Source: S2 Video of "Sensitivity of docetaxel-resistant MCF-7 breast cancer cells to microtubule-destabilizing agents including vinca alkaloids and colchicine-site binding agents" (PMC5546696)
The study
The authors compare two lines derived from human MCF-7 breast cancer cells: MCF-7TXT, selected by growth in docetaxel, and MCF-7CC, passaged equally long without drug. They test how each responds to drugs that stabilize or destabilize microtubules, using viability assays, fixed-cell staining, immunoblots and live imaging.

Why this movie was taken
It follows living MCF-7TXT cells in docetaxel, a microtubule stabilizer, and is paired with a movie of MCF-7CC cells. Cells received GFP-tagged α-tubulin (green, microtubules and tubulin) transiently for 24 h, so not every cell need be green. Blue is presumably the DNA dye Hoechst 33342, which the methods name only for a related assay. Single panel, deconvolved fluorescence, 37°C. The caption gives 10 µM docetaxel for 2 h (a figure legend says 2 µM), with an image every 3 min; recording began about 5 min after drug addition. The file has about 119 distinct frames, more than that interval predicts, so frame timing is uncertain. No clock or scale bar is visible in the frames supplied.

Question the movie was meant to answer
Does docetaxel change the microtubules of MCF-7TXT cells during the recording, and if so how and when?

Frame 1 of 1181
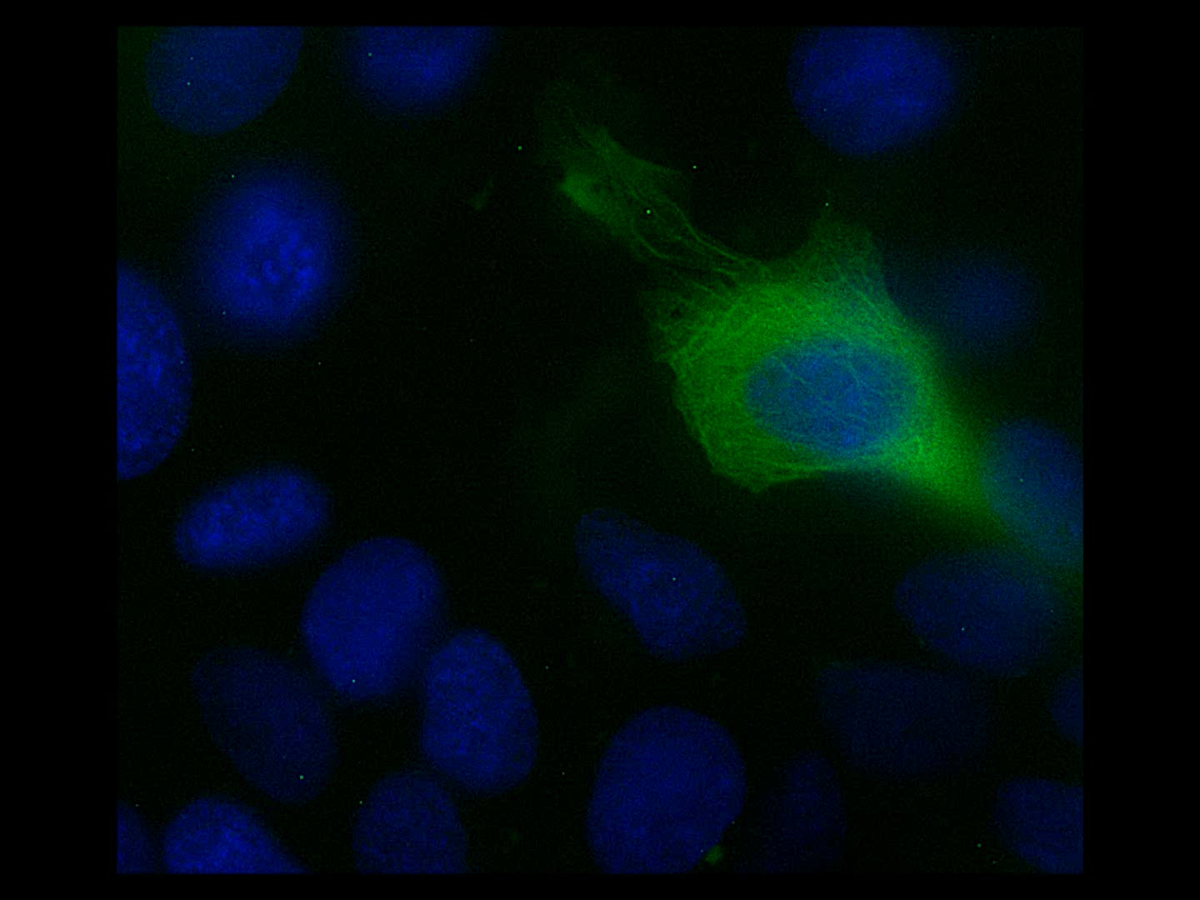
Microtubules in these breast cancer cells are hollow polymers of α/β-tubulin that normally grow and abruptly shorten at their plus ends, exchanging subunits with a soluble pool while they support cell shape and transport and, in mitosis, build the spindle. Docetaxel binds β-tubulin inside the polymer and strengthens contacts between subunits. In sensitive cells this suppresses shortening, shifts tubulin into polymer and often packs microtubules into bundles. MCF-7TXT cells were selected to survive docetaxel, so the movie asks whether their microtubules still respond. In earlier work on these lines, MCF-7TXT microtubules were about ten times less sensitive to docetaxel, yet 10 µM nearly stopped growth and shortening in both lines [PMC3900991].

Only one cell clearly expresses GFP-α-tubulin, so it carries nearly all the evidence; its neighbours show only DNA-stained nuclei. This cell is in interphase, with an intact oval nucleus and no spindle. Its microtubules form a fine, dense meshwork around the nucleus, and looser, wavy strands run through a neck into a spread protrusion. Single curved filaments cross the nucleus, probably beneath it, because the thin protrusion is in focus while the nuclei are blurred. The diffuse signal between filaments probably combines unpolymerized tubulin with microtubules out of focus. I see no thick bundles. Because docetaxel has been present for about five minutes, this is an early treated state rather than a drug-free baseline, and one frame cannot show whether microtubule dynamics have already slowed.

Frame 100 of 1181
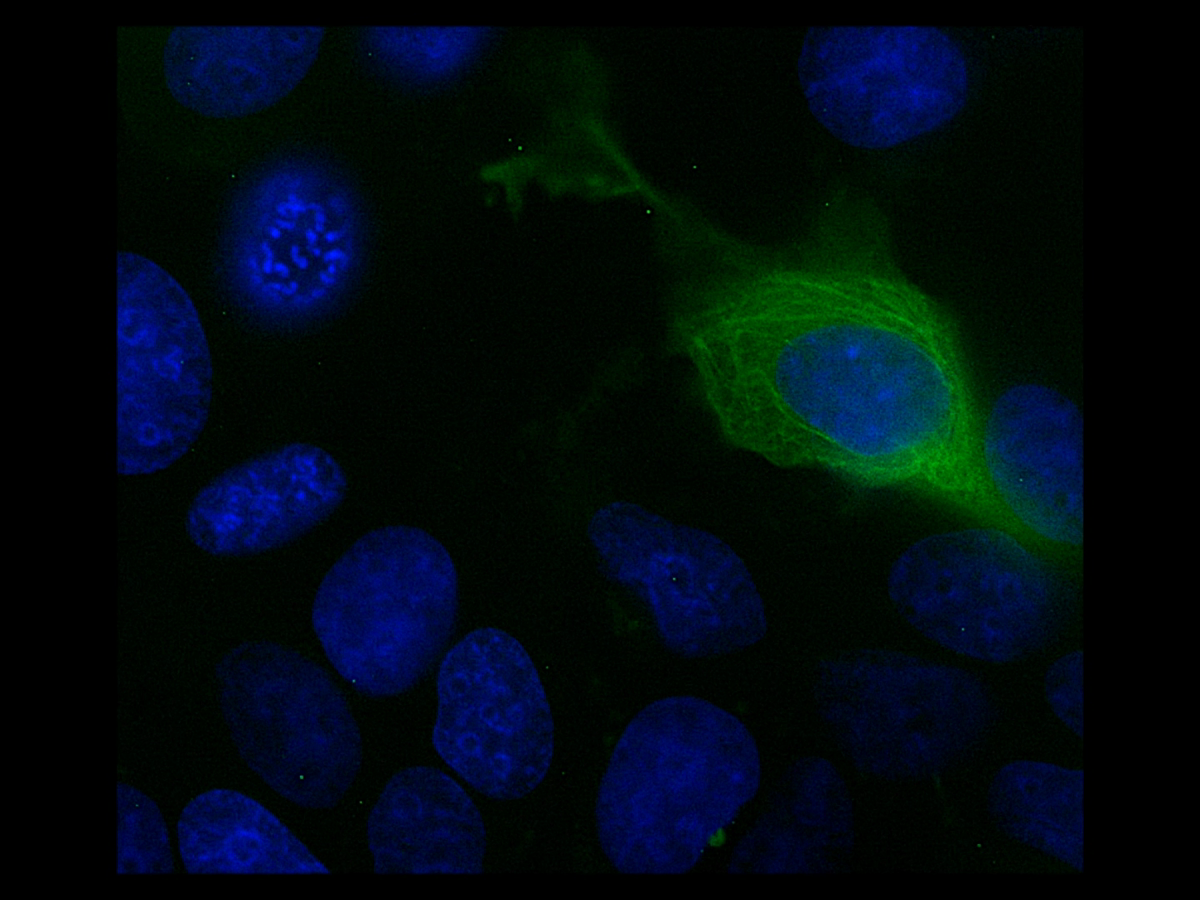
The GFP-tubulin cell stays in interphase, and its microtubules now run as longer, more parallel curved strands around the nucleus instead of a fine mesh. This could be early docetaxel-induced alignment or bundling, but the focal plane also rises: neighbouring nuclei sharpen while thin cell regions blur. That rise probably explains why the filaments beneath the nucleus disappear. Bundling is therefore suspected, not established.

The protrusion's neck narrows as its several wavy strands converge into one, while its tip pushes out a ragged, finger-like edge that is clear from about frame 51. The cell can still remodel its margin, probably by actin assembly and membrane ruffling.

An unlabelled neighbour contains condensed, rod-like chromosomes scattered around a clearer centre, fitting late prophase or prometaphase. Some were already visible at the start, so the sharper focus exaggerates their condensation. Individual chromosomes can be recognised from image to image and hardly change place relative to one another, which fits chromosomes confined by a nuclear envelope better than chromosomes being moved by a spindle. Without a tubulin or envelope label, I cannot confirm this.

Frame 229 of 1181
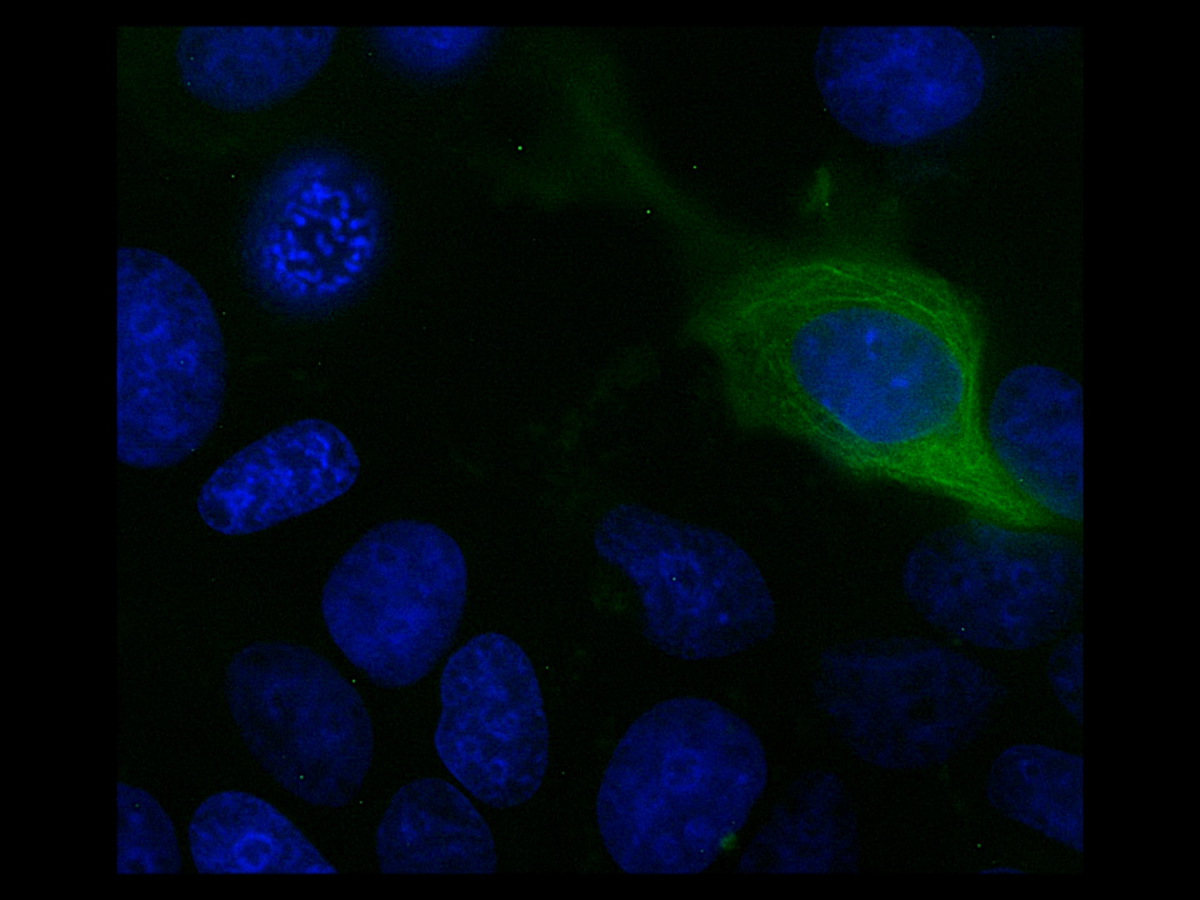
The GFP-tubulin cell keeps an interphase array, but its microtubules now stand out as fewer, more distinct arcs curving over one side of the nucleus and running down its flank into the tapered end beside a neighbouring nucleus. This continues the suspected alignment and would fit docetaxel-stabilized microtubules gathering into bundles. However, the mesh on the opposite side blurs, so focus may still be moving to a higher plane, and bundling remains unproven.

The protrusion's ragged edge folds into a short curved ridge near frame 143, fades, and briefly folds again near frame 211, while a small bright fold appears on another margin from about frame 221. Transient, relocating folds suggest actin-driven ruffling, so the earlier finger-like growth was probably not lasting extension; defocus also dims the protrusion.

The mitotic neighbour makes no progress toward a plate: the same individual chromosomes keep the same arrangement around a clearer centre that they had near frame 100. Such stillness argues against chromosomes being pulled about on a working spindle and favours a stalled late prophase, though docetaxel could also have frozen a prometaphase spindle. A nearby elongated nucleus shows coarser chromatin, perhaps early prophase or just sharper focus.

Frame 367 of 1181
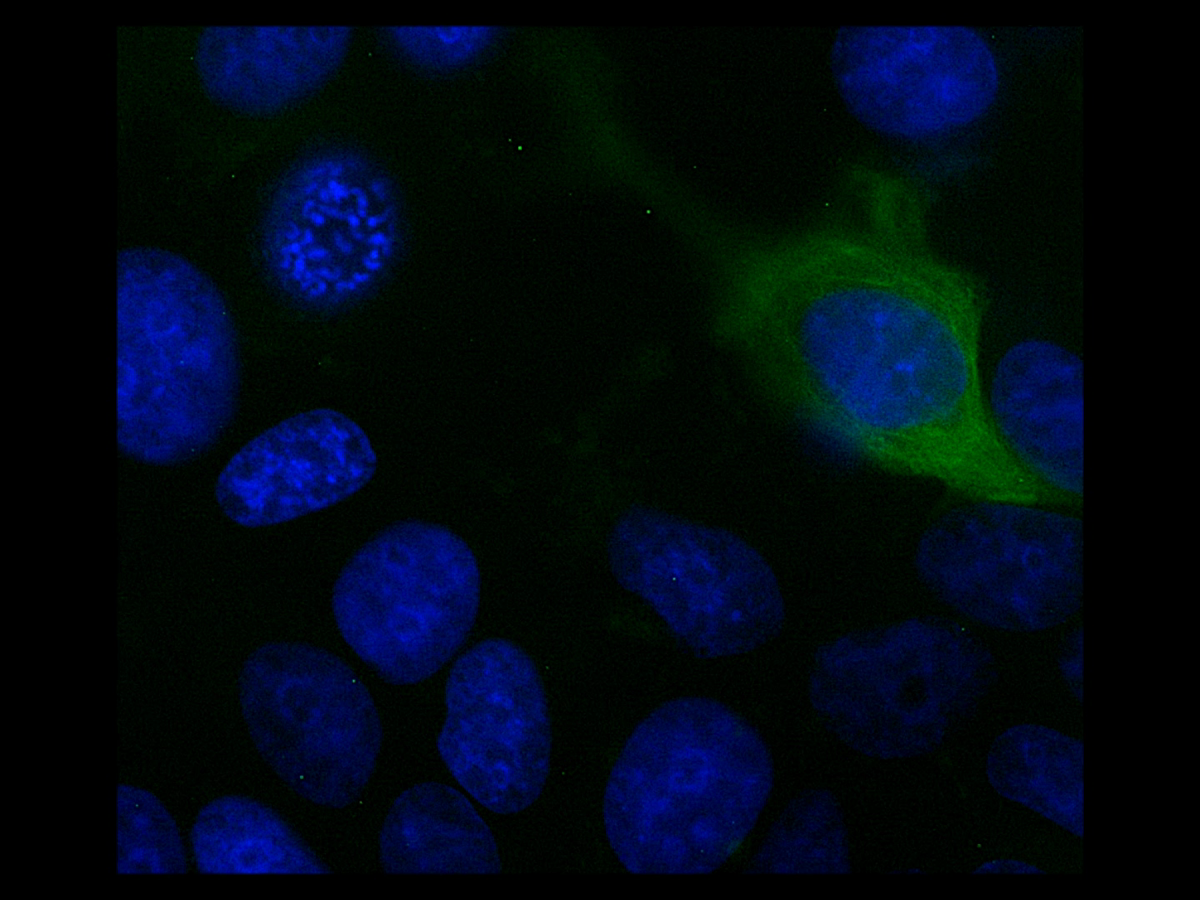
The GFP-tubulin cell stays in interphase, but its microtubules do not gather into progressively thicker bundles. The distinct arcs over the nucleus fade into a softer haze, leaving mainly short streaks near the nucleus and along the tapered end. This weakens the bundling suspected earlier. Focus shift or bleaching could explain the lost contrast, so it is not evidence of depolymerization, which docetaxel should oppose.

The cell's margin stays active: its fold bends, nearly flattens by frame 298, rises again by frame 344, then broadens into a tubulin-containing bulge. Repeated folding fits actin-driven ruffling, with tubulin probably filling the new cytoplasm. Meanwhile the long protrusion dims further.

The mitotic neighbour's condensed chromosomes have kept the same individual positions for about 37 distinct images, roughly 37 min if the file spans the two-hour treatment evenly. This is more than slow alignment: the chromosomes are essentially immobile. In earlier work, docetaxel at 0.5 µM or more stopped chromosome movement in this line [PMC3900991], and strong light alone delays chromosome alignment in human cells [PMC10620154], so either could contribute. The coarse-textured elongated nucleus has not resolved into separate chromosomes, so prophase remains unproven.

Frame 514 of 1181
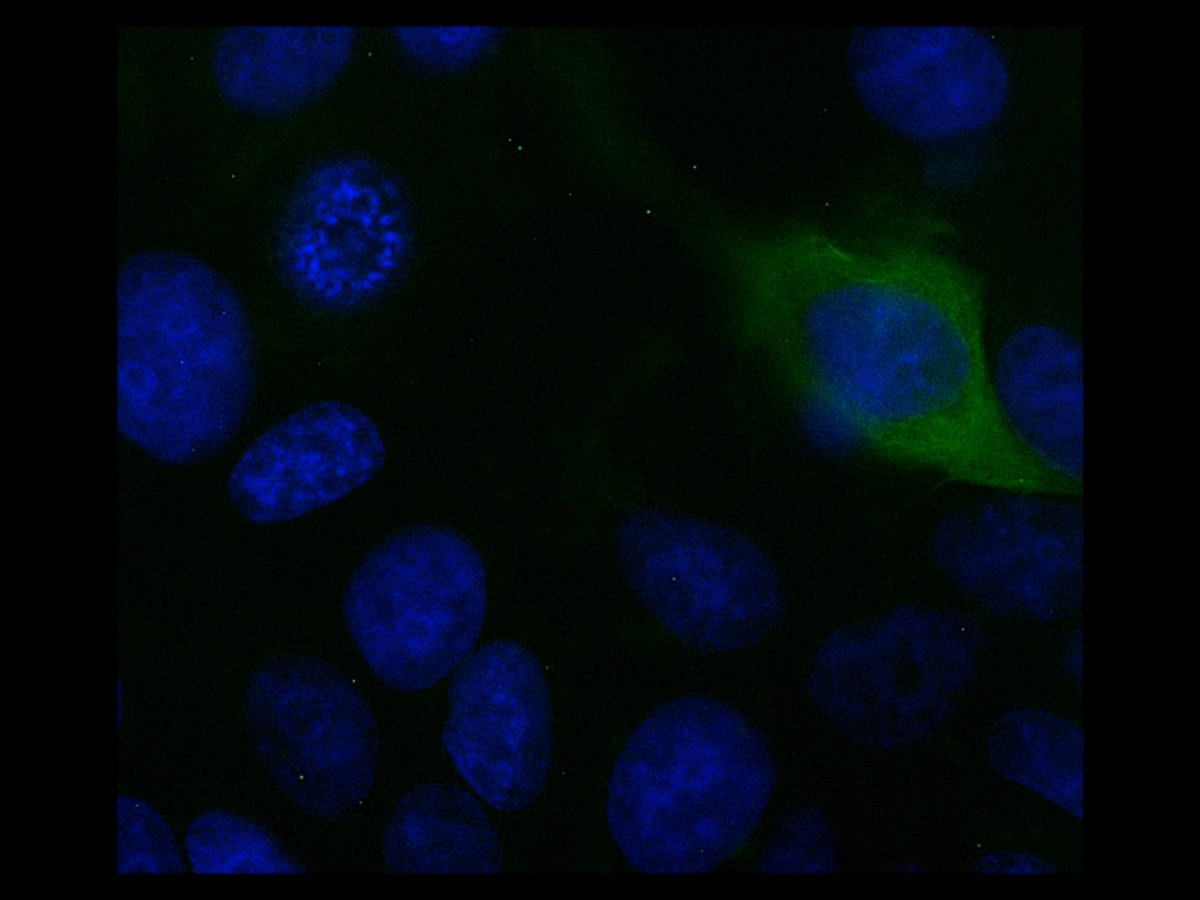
The GFP-tubulin cell keeps reshaping its margin without visibly gathering its whole microtubule array into thick bundles. Its broad bulge shrinks and leans over, rises as a thin-rimmed loop near frame 416 with a smaller loop beside it, then collapses to a faint veil. The loops could be curling membrane ruffles or macropinocytic cups, both actin-driven, or blebs; without a membrane or actin marker I cannot choose. From about frame 425, a short bright strand lies in the cell margin beneath the ruffle and outlasts it through frame 514. Because it stays while the ruffle comes and goes, it may be a tight local group of microtubules or a folded edge. The rest of the array becomes hazier, with fine strands still visible in the tapered end, so focus or bleaching remains more likely than microtubule loss.

The mitotic neighbour's chromosomes still hold the same places after about 52 distinct images, roughly 51 min if the file spans two hours evenly. An optical section through a stalled late prophase, with chromosomes against the nuclear envelope, would look like this, so spindle failure is not implied. The elongated nucleus does not advance, weakening the prophase reading. Docetaxel, light stress on dye-loaded DNA, or both could be holding the mitotic cell.

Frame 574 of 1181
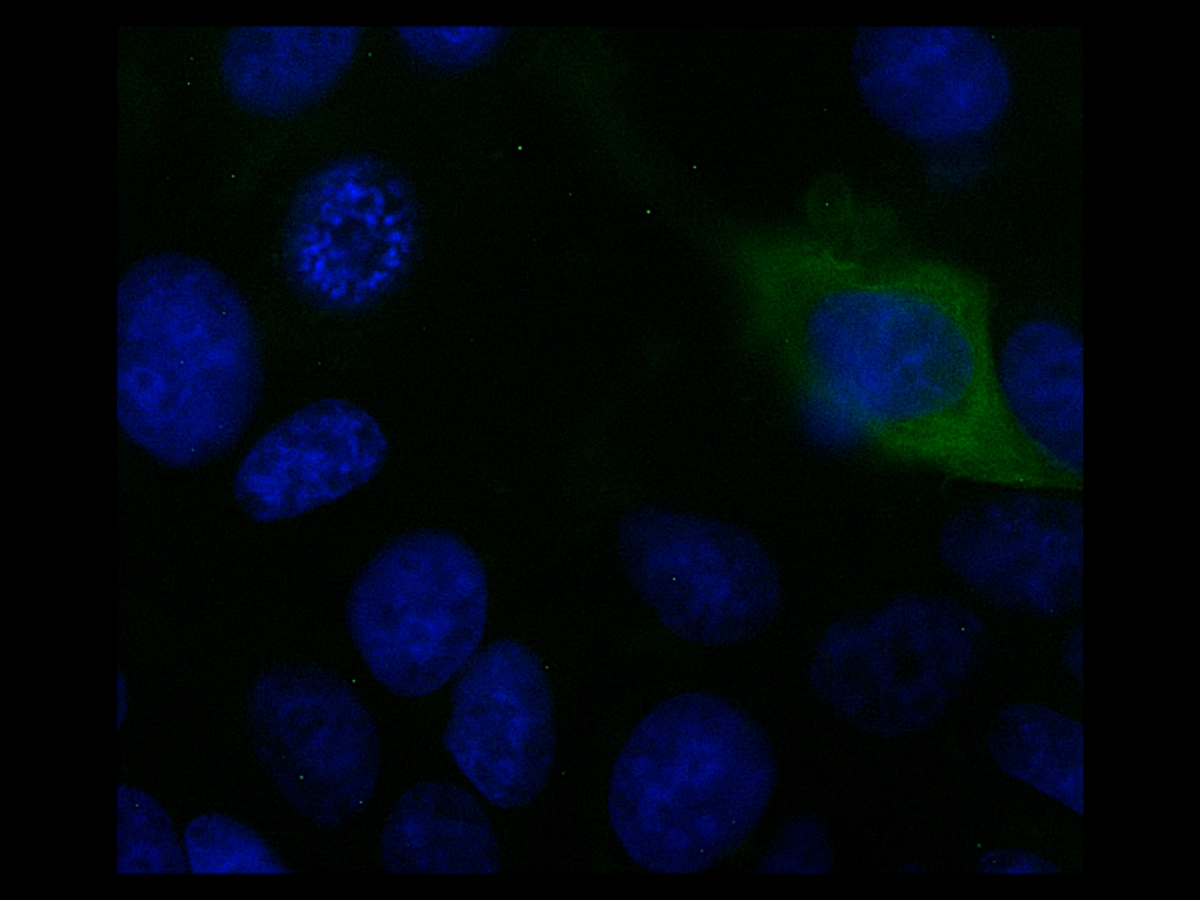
The GFP-tubulin cell starts another round of membrane activity at the same margin while its interphase microtubule array stays essentially the same. After the last fold collapses, a faint veil spreads outward by frame 544, thickens into a curved ridge by frame 564, and by frame 574 has become rounded lobes, one with a thin rim and a dimmer centre. A bleb full of cytoplasm should contain free tubulin throughout, so the dim centre leans toward a curling ruffle or macropinocytic cup enclosing medium, though an optical section could mislead. Recurrence at one site suggests persistent local actin-regulating signals, probably Rac-driven, and shows that the cell's edge stays active in docetaxel.

The microtubules remain a soft haze with fine strands toward the tapered end, giving no new sign of bundling or loss. The mitotic neighbour's chromosomes keep their open-centred arrangement and the elongated nucleus does not advance, so neither shows cell-cycle progress.

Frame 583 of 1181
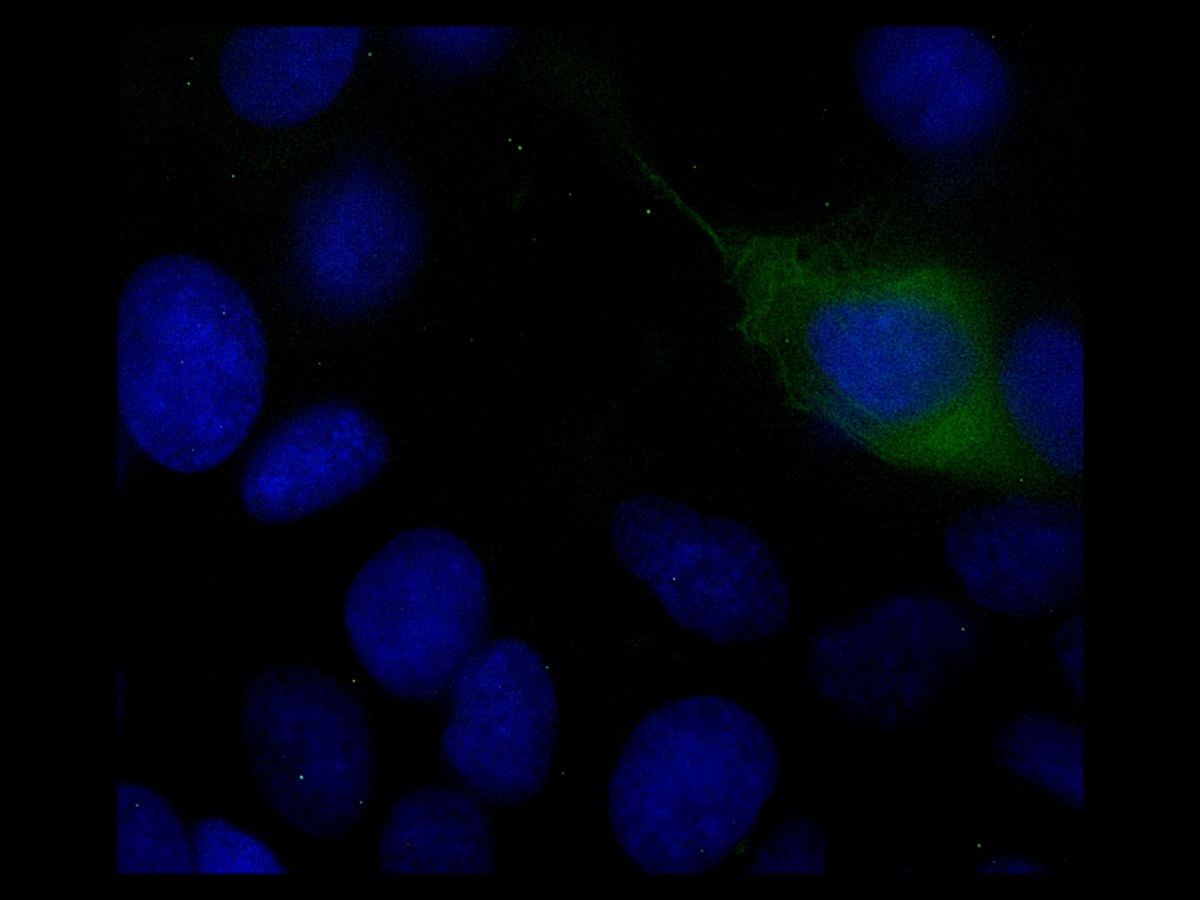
The GFP-tubulin cell still holds an intact microtubule network near its base, now exposed because a second image series begins here at a different focus, probably nearer the substrate. The paired MCF-7CC movie switches at the same frame, so the sudden change comes from the recording, and brightness cannot be compared across it. Fine, wavy and looped filaments fill the region where the long protrusion begins, and a slender tubulin-containing strand continues into its neck. Closely spaced strands also curve beneath one flank of the nucleus. These structures show that the protrusion's earlier dimming did not mean it had retracted or lost all its microtubules. Curved filaments at the margin could reflect stabilized polymer bending as it grows or is pushed against the edge, but their separate, thin appearance does not amount to thick bundling.

The rounded lobes disappear from this plane, leaving a faint fringe; they probably lay higher, as a dorsal ruffle or cup would, though collapse is possible. The mitotic neighbour, likely rounded up and taller, blurs completely, so its lost chromosome pattern is not evidence of decondensation or mitotic exit. The nuclei barely move, so little time probably passed between the two series.

